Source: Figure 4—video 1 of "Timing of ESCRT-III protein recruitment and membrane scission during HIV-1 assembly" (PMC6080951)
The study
The authors image single HIV-1 virus-like particles assembling at the plasma membrane of living cultured human cells, to work out the timing of Gag assembly, membrane bending, ESCRT-III/VPS4 recruitment and membrane scission.

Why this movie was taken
It is part of the membrane-bending measurements. HEK293T cells were transfected with HIV-1 Gag, untagged and mEGFP-tagged (4:1; tag at the carboxyl terminus), and imaged by polarized TIRF microscopy at 37°C or unstated temperature for this set-up, starting about 3.5 h after transfection. Excitation alternated between polarization perpendicular (P) and parallel (S) to the glass. Left: calculated P+2S, the amount of Gag. Right: ratio image P/S, which reports average fluorophore orientation and is used as a readout of membrane shape; outside the cell the ratio is calculated from little signal. Puncta on the left are Gag at individual sites. One combined image every 30 s; printed clock 0:00 to 53:00 min. No scale bar.

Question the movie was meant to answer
Does the P/S ratio at individual Gag sites change over time, and how does any change relate to the amount of Gag there?

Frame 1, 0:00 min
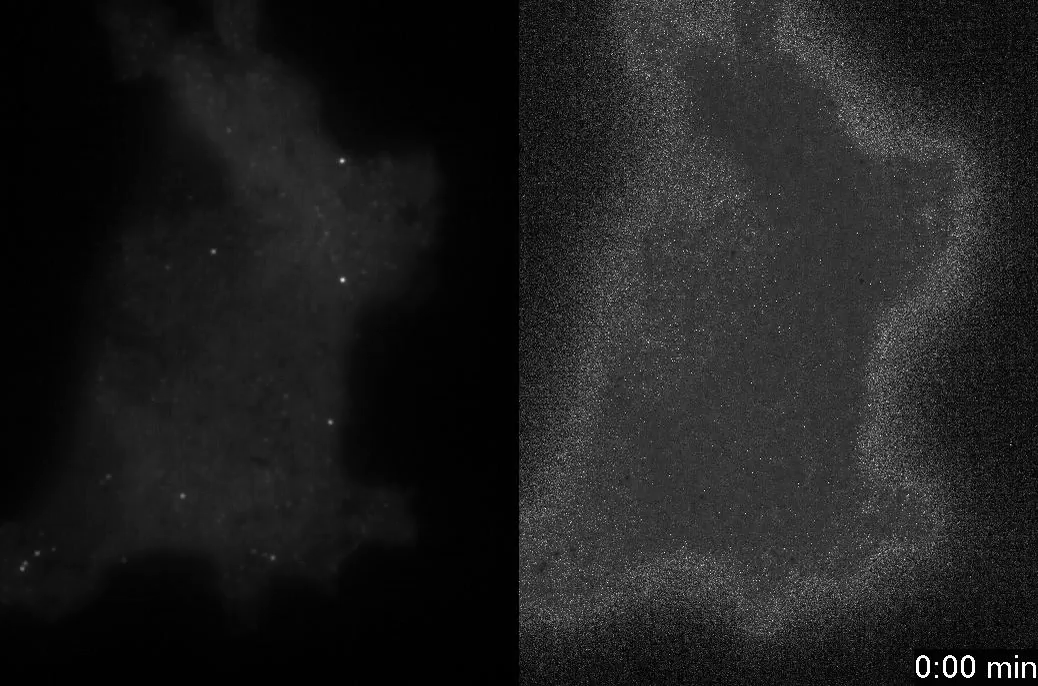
HIV-1 Gag drives virus assembly from inside the host cell. From other work, its myristoylated matrix domain binds the inner leaflet of the plasma membrane, its capsid domains join into a curved lattice around RNA, and its p6 region recruits ESCRT factors that help cut the bud neck. Without other viral components, Gag still makes virus-like particles. Here mEGFP sits on the carboxyl terminus, facing the particle interior. Because its dipole is partly constrained relative to the membrane, P/S can report whether the Gag layer lies flat or wraps into a bud, while P+2S tracks how much Gag has arrived. The experiment asks whether bending accompanies Gag accumulation or follows it.

This cell is early in assembly: most Gag is diffuse, in the cytosol and probably as small membrane-bound species, with only a few bright puncta and some fainter ones. P/S is nearly uniform beneath the cell, but a few existing puncta, including one bright site near the right edge and some in the lower-left extension, coincide with small low-ratio spots. Gag there is already oriented differently on average, probably on curved membrane, though one frame cannot show when that arose. The noisy high-ratio rim reflects weak signal, not budding.

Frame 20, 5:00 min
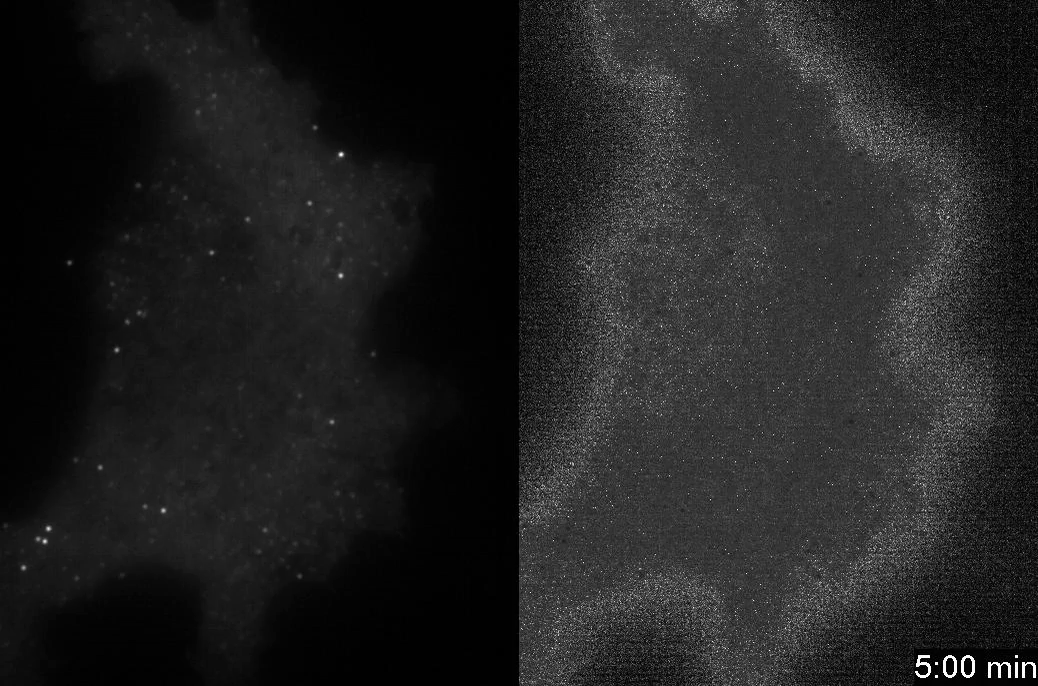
The cell has moved into a phase of widespread assembly: Gag is nucleating lattices at many separate membrane sites. Dozens of faint puncta now dot the basal membrane, notably in the upper extension, along the left side and near the lower margin. They accumulate steadily from the first minute, from roughly 20 clear sites to about 70. Diffuse Gag near the glass stays level meanwhile, so the rise needs no growing pool there; Gag delivery matched by its capture into lattices could explain it. Most of the oldest bright sites persist with little obvious growth, although one in the lower-left extension gains about 40% more Gag.

Most of these young sites have no visible P/S counterpart one by one, because their Gag is small against the diffuse background. Averaged together, however, faint sites that last already read about 8% below their surroundings, so reorientation may start early. Low-ratio spots coincide with a newer punctum in the upper right and an older one in the lower right, suggesting oriented, probably curved Gag.

The cell is also spreading on its lower right and reshaping its lower margin. A punctum at the moving right edge brightened within about a minute and later dimmed, so edge motion may explain it better than assembly.

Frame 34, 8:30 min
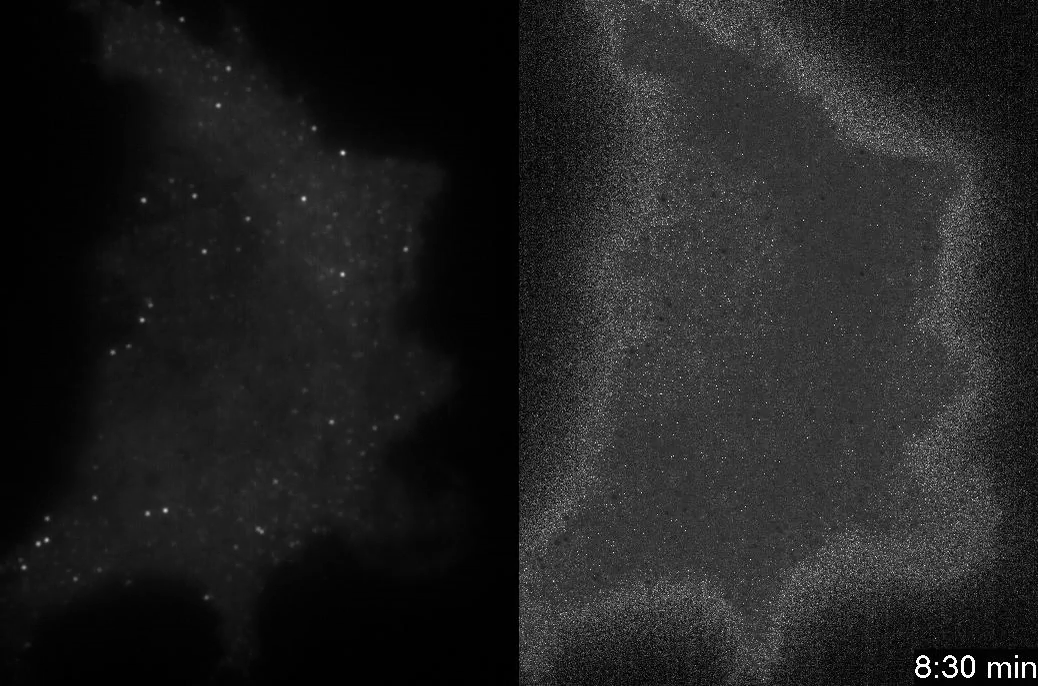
A subset of Gag lattices is now growing by recruiting more Gag. Sites in the upper extension and on the upper left stand out more strongly than at 5:00, and one on the upper right brightens clearly by about 6:30. Meanwhile, the oldest sites in the lower-left extension hold roughly steady, as expected if they have nearly finished adding Gag.

More low-ratio spots now dot P/S. Some match established puncta on the right side, and another matches a brighter punctum near the right margin. Gag there has probably gained a distinct orientation on curved membrane, but these snapshots cannot show whether bending lagged recruitment, and stronger signal alone makes low ratios easier to detect.

Many faint puncta on the left are no longer visible; those small assemblies may have come apart, or the membrane may have lifted out of the TIRF field. The cell keeps remodelling: its right-hand notch fills in, and by 8:00 to 8:30 a thin, Gag-poor sheet spreads from the lower right, so sites there are carried along and need tracking.

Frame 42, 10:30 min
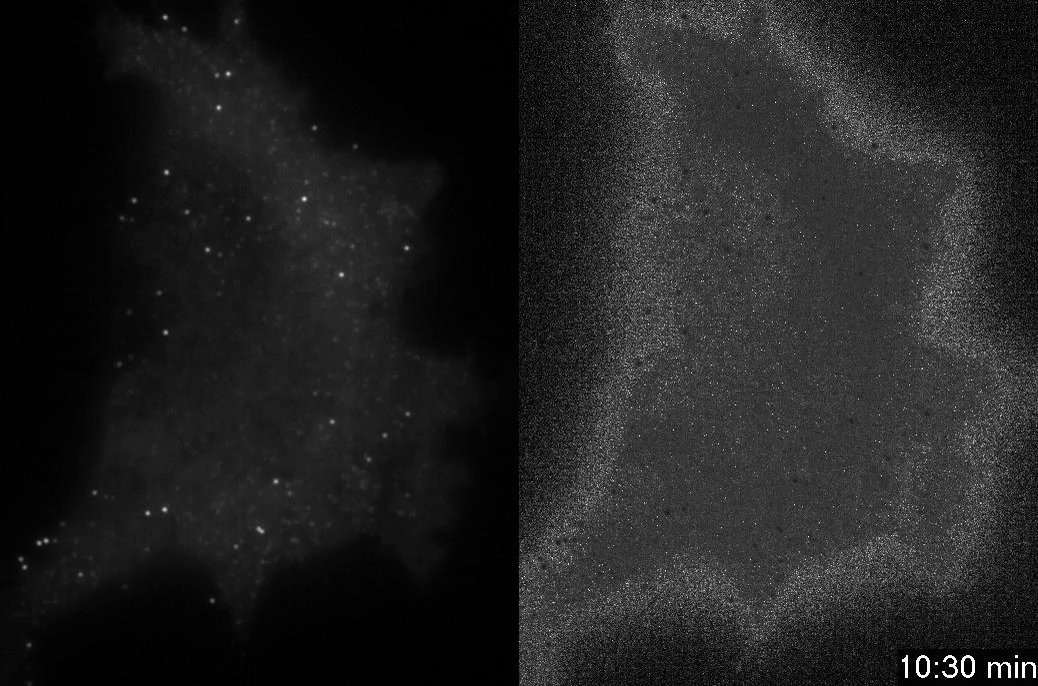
Some Gag lattices are still recruiting Gag, and one shows reorientation during recruitment. The site near the lower centre, barely visible before 8:00, holds a little under half of its 10:30 Gag at 8:30 and roughly doubles by 10:00, then slows. Its P/S is already about 20% below the surroundings at 8:30 and about 30% below by 10:00. Gag there is therefore reoriented, and has probably begun to curve the membrane, while the lattice is still growing. The deepening need not mean that the existing Gag turns further, because each added molecule also outweighs more of the diffuse background. Established sites on the right and lower left hold nearly constant, consistent with slow or finished addition.

Puncta along the left side shift position as that part of the cell remodels, so some changes there reflect motion rather than new assembly. The bright site at the upper-right edge dims by 9:00 and then wanders just beyond the cell body. It may sit on a thin protrusion or be a released particle; dimming alone does not demonstrate scission.

The lower-right sheet broadens and gains diffuse Gag, probably as cytoplasm enters behind its advancing edge, giving new basal membrane access to Gag.

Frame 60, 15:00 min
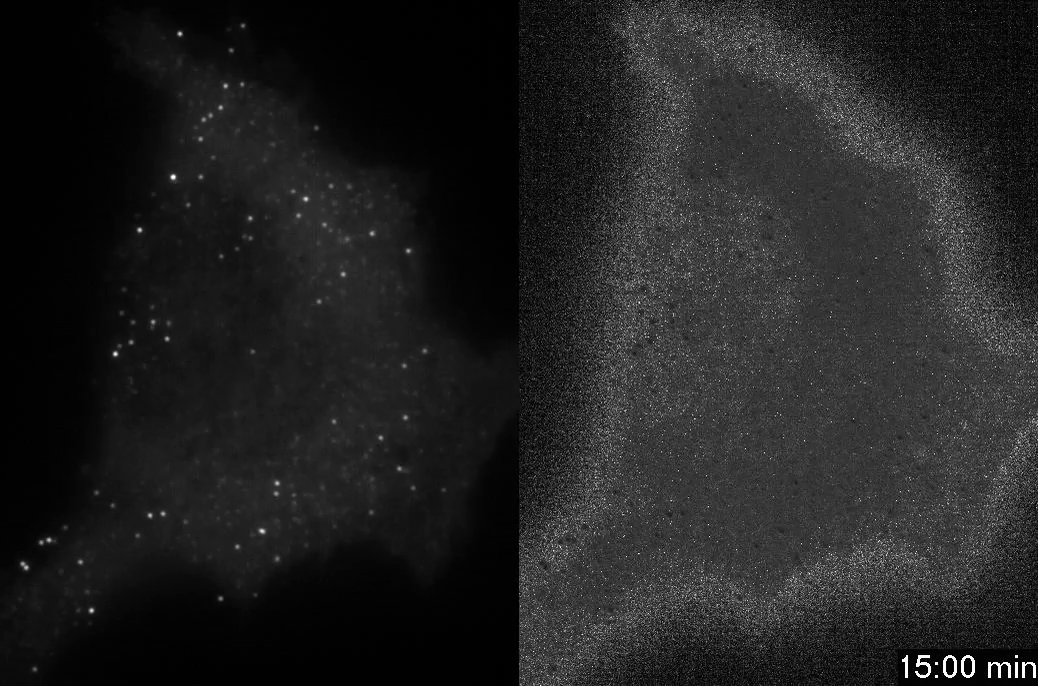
Gag assembly is widening again: new lattices build up as several existing ones recruit more Gag, and bright sites rise from about 36 to 63. On the left side, a cluster of puncta becomes prominent from about 12:00 to 13:30, where earlier sites were sparse or faint; more also stand out in the upper extension and on the right. The upper-left site brightens markedly by 12:30, while the established sites on the right and in the lower-left extension change little, so the lattices are growing out of step.

Several sites in the left cluster now have low-ratio spots, extending the link between Gag accumulation and probable membrane curvature to this newer cohort. Averaged over the cell, the faintest lasting sites already read about 7% below their surroundings and the brightest about 26% below. Most of that difference is what mixing with diffuse Gag would produce if Gag took the same orientation from early on. This gives no sign of a long phase of unreoriented growth, although a small flat lattice that orients its tag in the same way would look alike.

Not every bright spot need be assembly: one near the lower-left margin is bright by 12:00, then shifts outward, so it may have moved in. The lower-right sheet spreads beyond the field while the lower-central protrusion retracts, probably by actin remodelling, again demanding site tracking.

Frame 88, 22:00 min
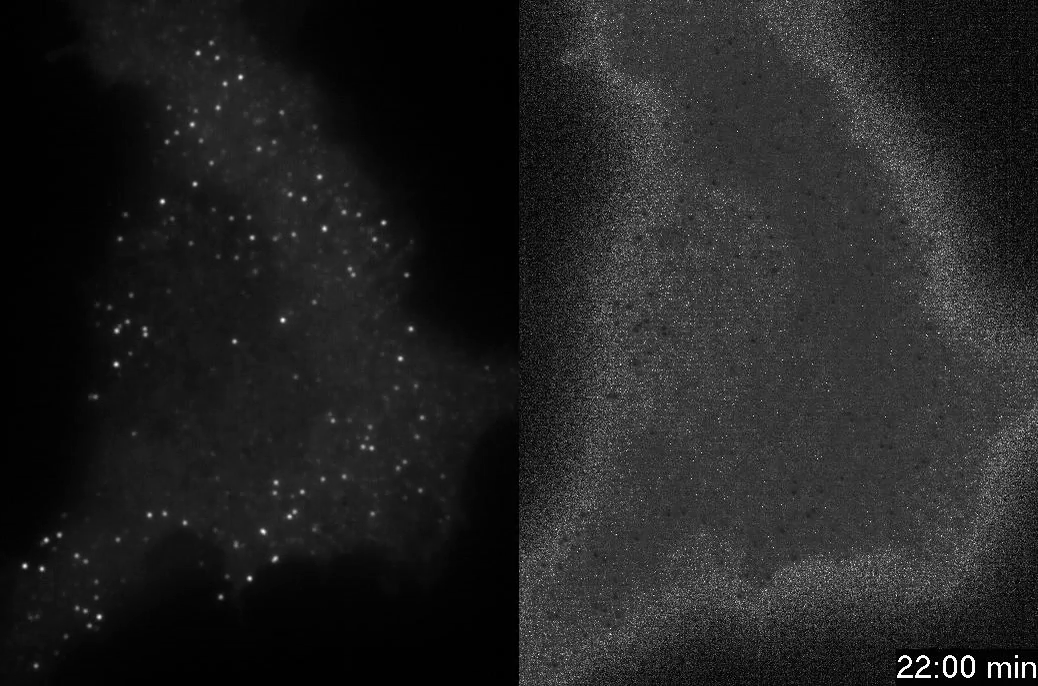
Gag assembly is spreading over more of the basal membrane: more lattices have become bright enough to stand out, from about 63 to just over 100, and many now bear the low P/S mark of reoriented Gag. Puncta fill in through the upper extension, the right side and a band along the lower margin, building up progressively rather than in one burst.

Low-ratio spots multiply alongside, becoming plentiful by about 18:30 to 20:30. Some match newly prominent sites, such as a pair on the lower right and a site near the cell centre, so the cohort that began after 15:00 is probably curving membrane too. Faint lasting sites average about 7% below their surroundings, moderate ones about 12% and the brightest about 26%. Once the diffuse background is allowed for, these groups differ little, so Gag seems to take its new orientation well before a lattice is full.

In the left cluster, sites crowd into one bright clump at 18:30 to 19:30, then separate, so that brightening reflects lateral movement, not recruitment. The upper extension widens while the lower-right point retracts, carrying sites along.

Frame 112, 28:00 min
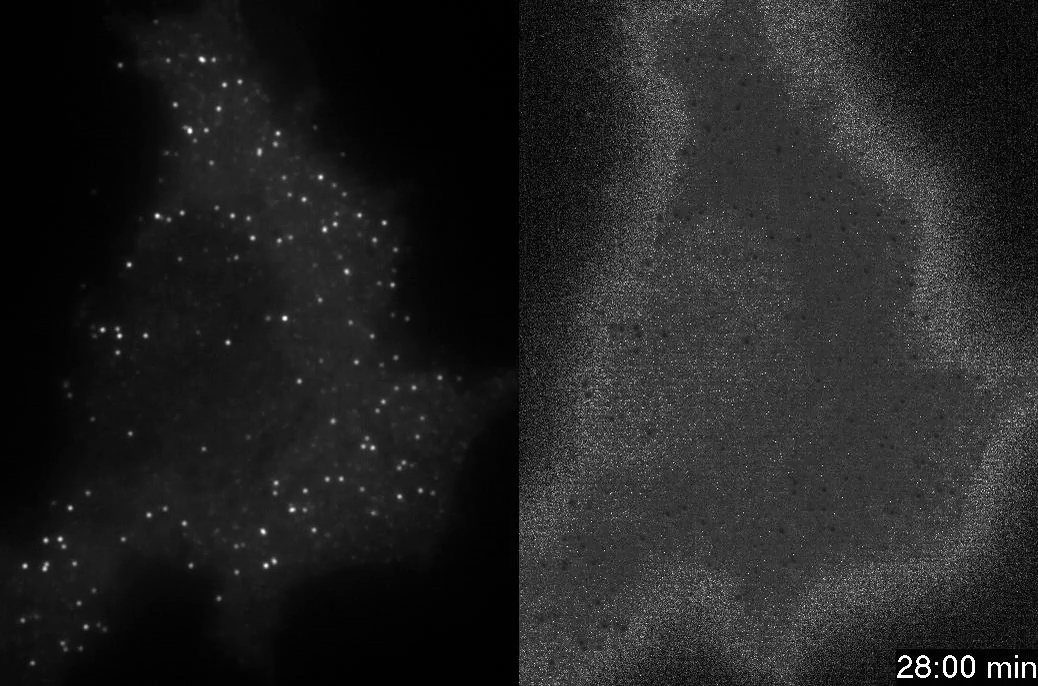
Gag assembly is now maturing more than spreading: fewer sites look newly started, while faint ones along the right side and lower-right lobe have recruited enough Gag to stand out clearly. One dim site near the cell centre also brightens gradually by 28:00. Many earlier bright sites, including the central one and the pair on the lower right, persist at similar brightness, as expected for lattices that have largely stopped adding Gag. Their persistence does not exclude scission, since a released particle can stay trapped beneath the cell.

Low-ratio spots become more numerous along the right side, where Gag has accumulated, and remain at established sites near the centre. The reoriented state therefore seems to last once acquired, fitting a stable bud or closed particle, though P/S cannot tell these apart.

The upper extension narrows again while a thin, Gag-poor protrusion grows from the lower margin by 27:00. Puncta in the left cluster crowd together near 24:00, then disperse, so movement still complicates intensity there.

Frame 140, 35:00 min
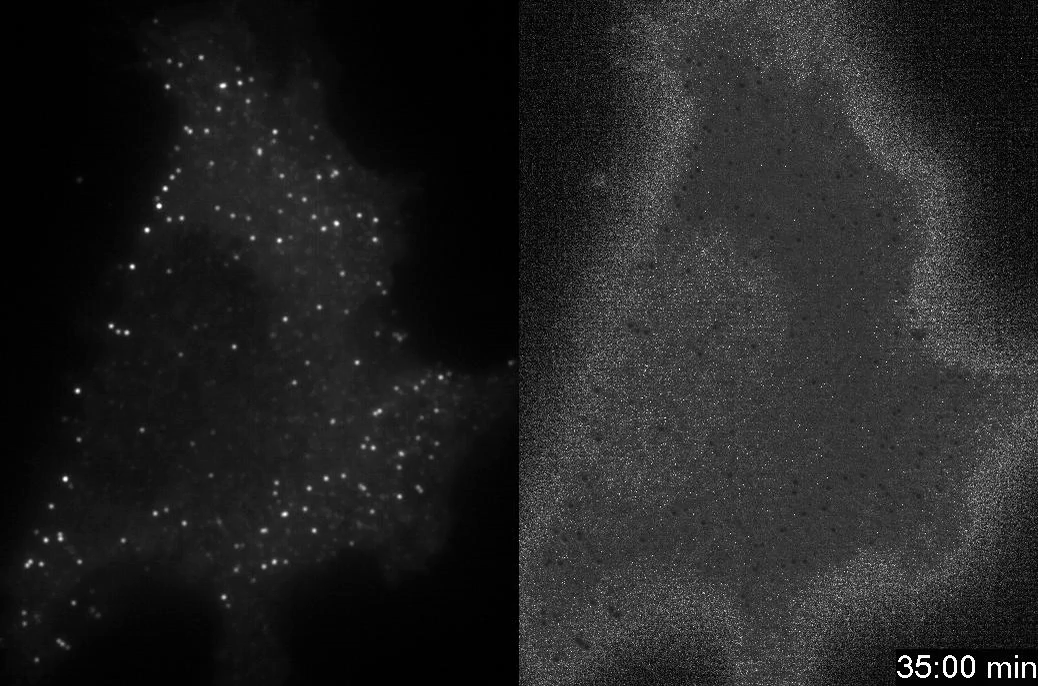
Gag assembly has largely levelled off, and cell movement now causes most of the visible change. Established sites in the upper extension and on the right mostly persist, many still with low-ratio spots, so their reoriented Gag appears stable. Some recruitment probably continues in the lower-right lobe, where additional small puncta become visible among the older ones.

The left edge straightens, and puncta there become strung along it, especially by 31:30 to 32:30. Several look very bright with prominent low-ratio spots, but existing sites swept together or repositioned at the edge would explain this better than a synchronized wave of Gag addition. On the upper right, a thin, Gag-poor sheet extends around 32:30 to 33:30 and then withdraws, while the lower protrusion broadens, probably through actin-driven remodelling.

The central site dims somewhat yet stays in place; loss of Gag, slight lifting from the glass or bleaching could all contribute, so this is not evidence of scission.

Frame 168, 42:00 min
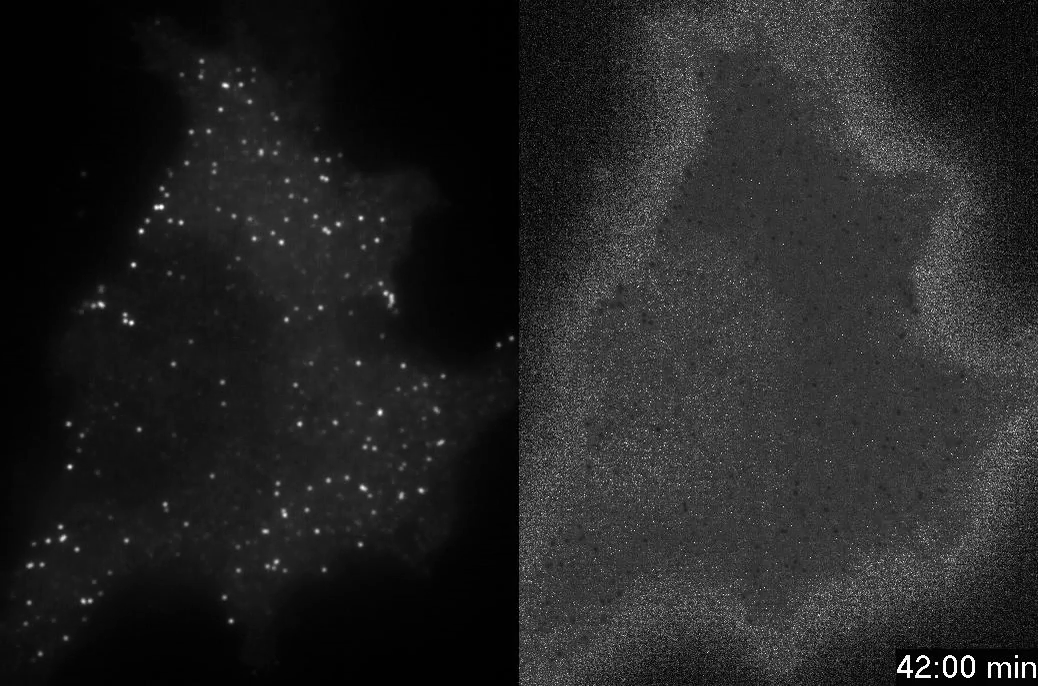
Gag assembly stays near its plateau, with slow additions among stable sites. Most established puncta in the upper extension and on the right keep their brightness, and many keep low-ratio spots, so reoriented Gag still looks long-lived. At least one lattice is a true late starter: just right of centre, Gag is barely detectable at 35:00, then builds up at a fixed position, reaching about 60% of its 42:00 amount by 37:00 and rising more slowly afterwards. P/S there falls over the same two minutes to about a quarter below the surroundings and changes little as Gag continues to arrive. Its Gag therefore reorients, probably on curving membrane, during recruitment rather than after it.

The cell's edges change most. On the upper right, a sheet extends from about 37:00 and, unlike the earlier brief one, persists through the interval and holds diffuse Gag but few puncta, as expected for newly spread membrane where lattices have had little time to assemble. The left edge also pushes outward while the lower protrusion retracts.

Puncta at the right-hand notch become a bright string along the concave edge. Low ratio was already evident there at 35:00, when those puncta were dim, so their brightening probably reflects gathering or closer contact with the glass rather than the onset of bending. The weak diffuse Gag at that edge also makes low ratios easier to see.

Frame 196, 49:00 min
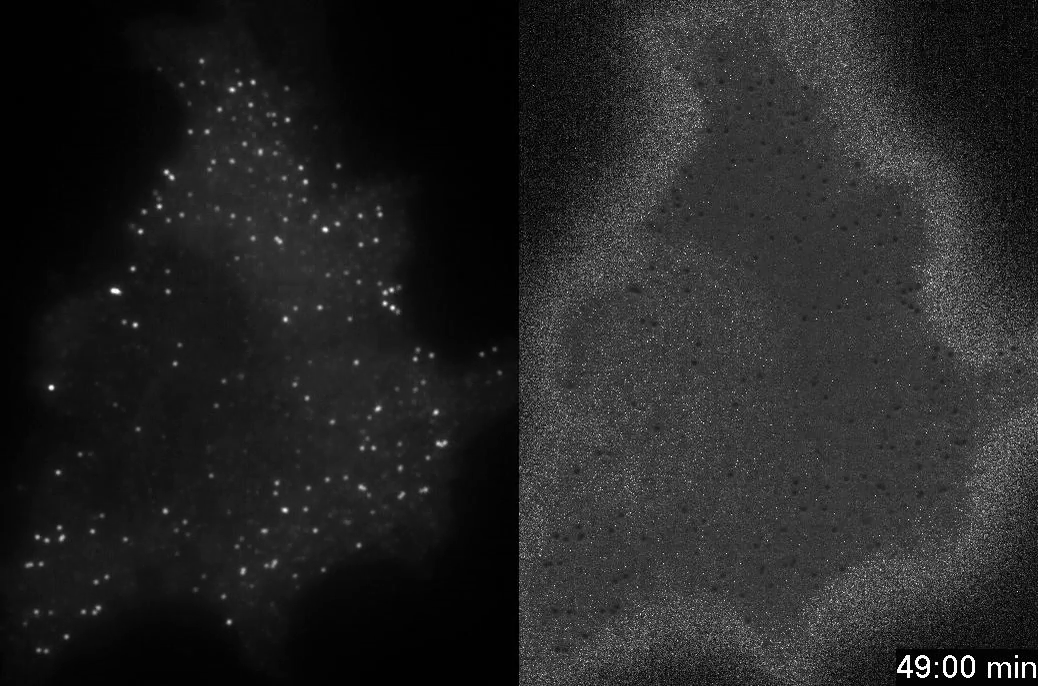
Gag assembly remains near its plateau, so most changes in punctum brightness now come from sites moving with the cell. Puncta strung along the right-hand notch bunch repeatedly, then separate by 49:00 into several sites with their own low-ratio spots. That supports gathering as the cause of their earlier brightening and shows that these lattices keep their identity and oriented Gag when crowded.

The late-started site just right of centre leaves its fixed place after 42:30, moves several punctum widths by 44:00 with similar brightness and low P/S, then stops while its neighbours hold still. In other work, a jump in mobility after the Gag plateau marked release in some HIV-1 particles (PMC2766258), so this may be a freed particle caught beneath the cell; a bud dragged by the cortex could move likewise, and scission is not shown.

The left edge pushes outward, and a bright punctum appears there between 44:00 and 45:30, then stays. With no gradual build-up, it probably arrived already assembled or came into the TIRF field. Low-ratio spots look sharper across the cell at 49:00, but so general a change may reflect focus rather than simultaneous bending. The upper-right sheet has partly withdrawn.

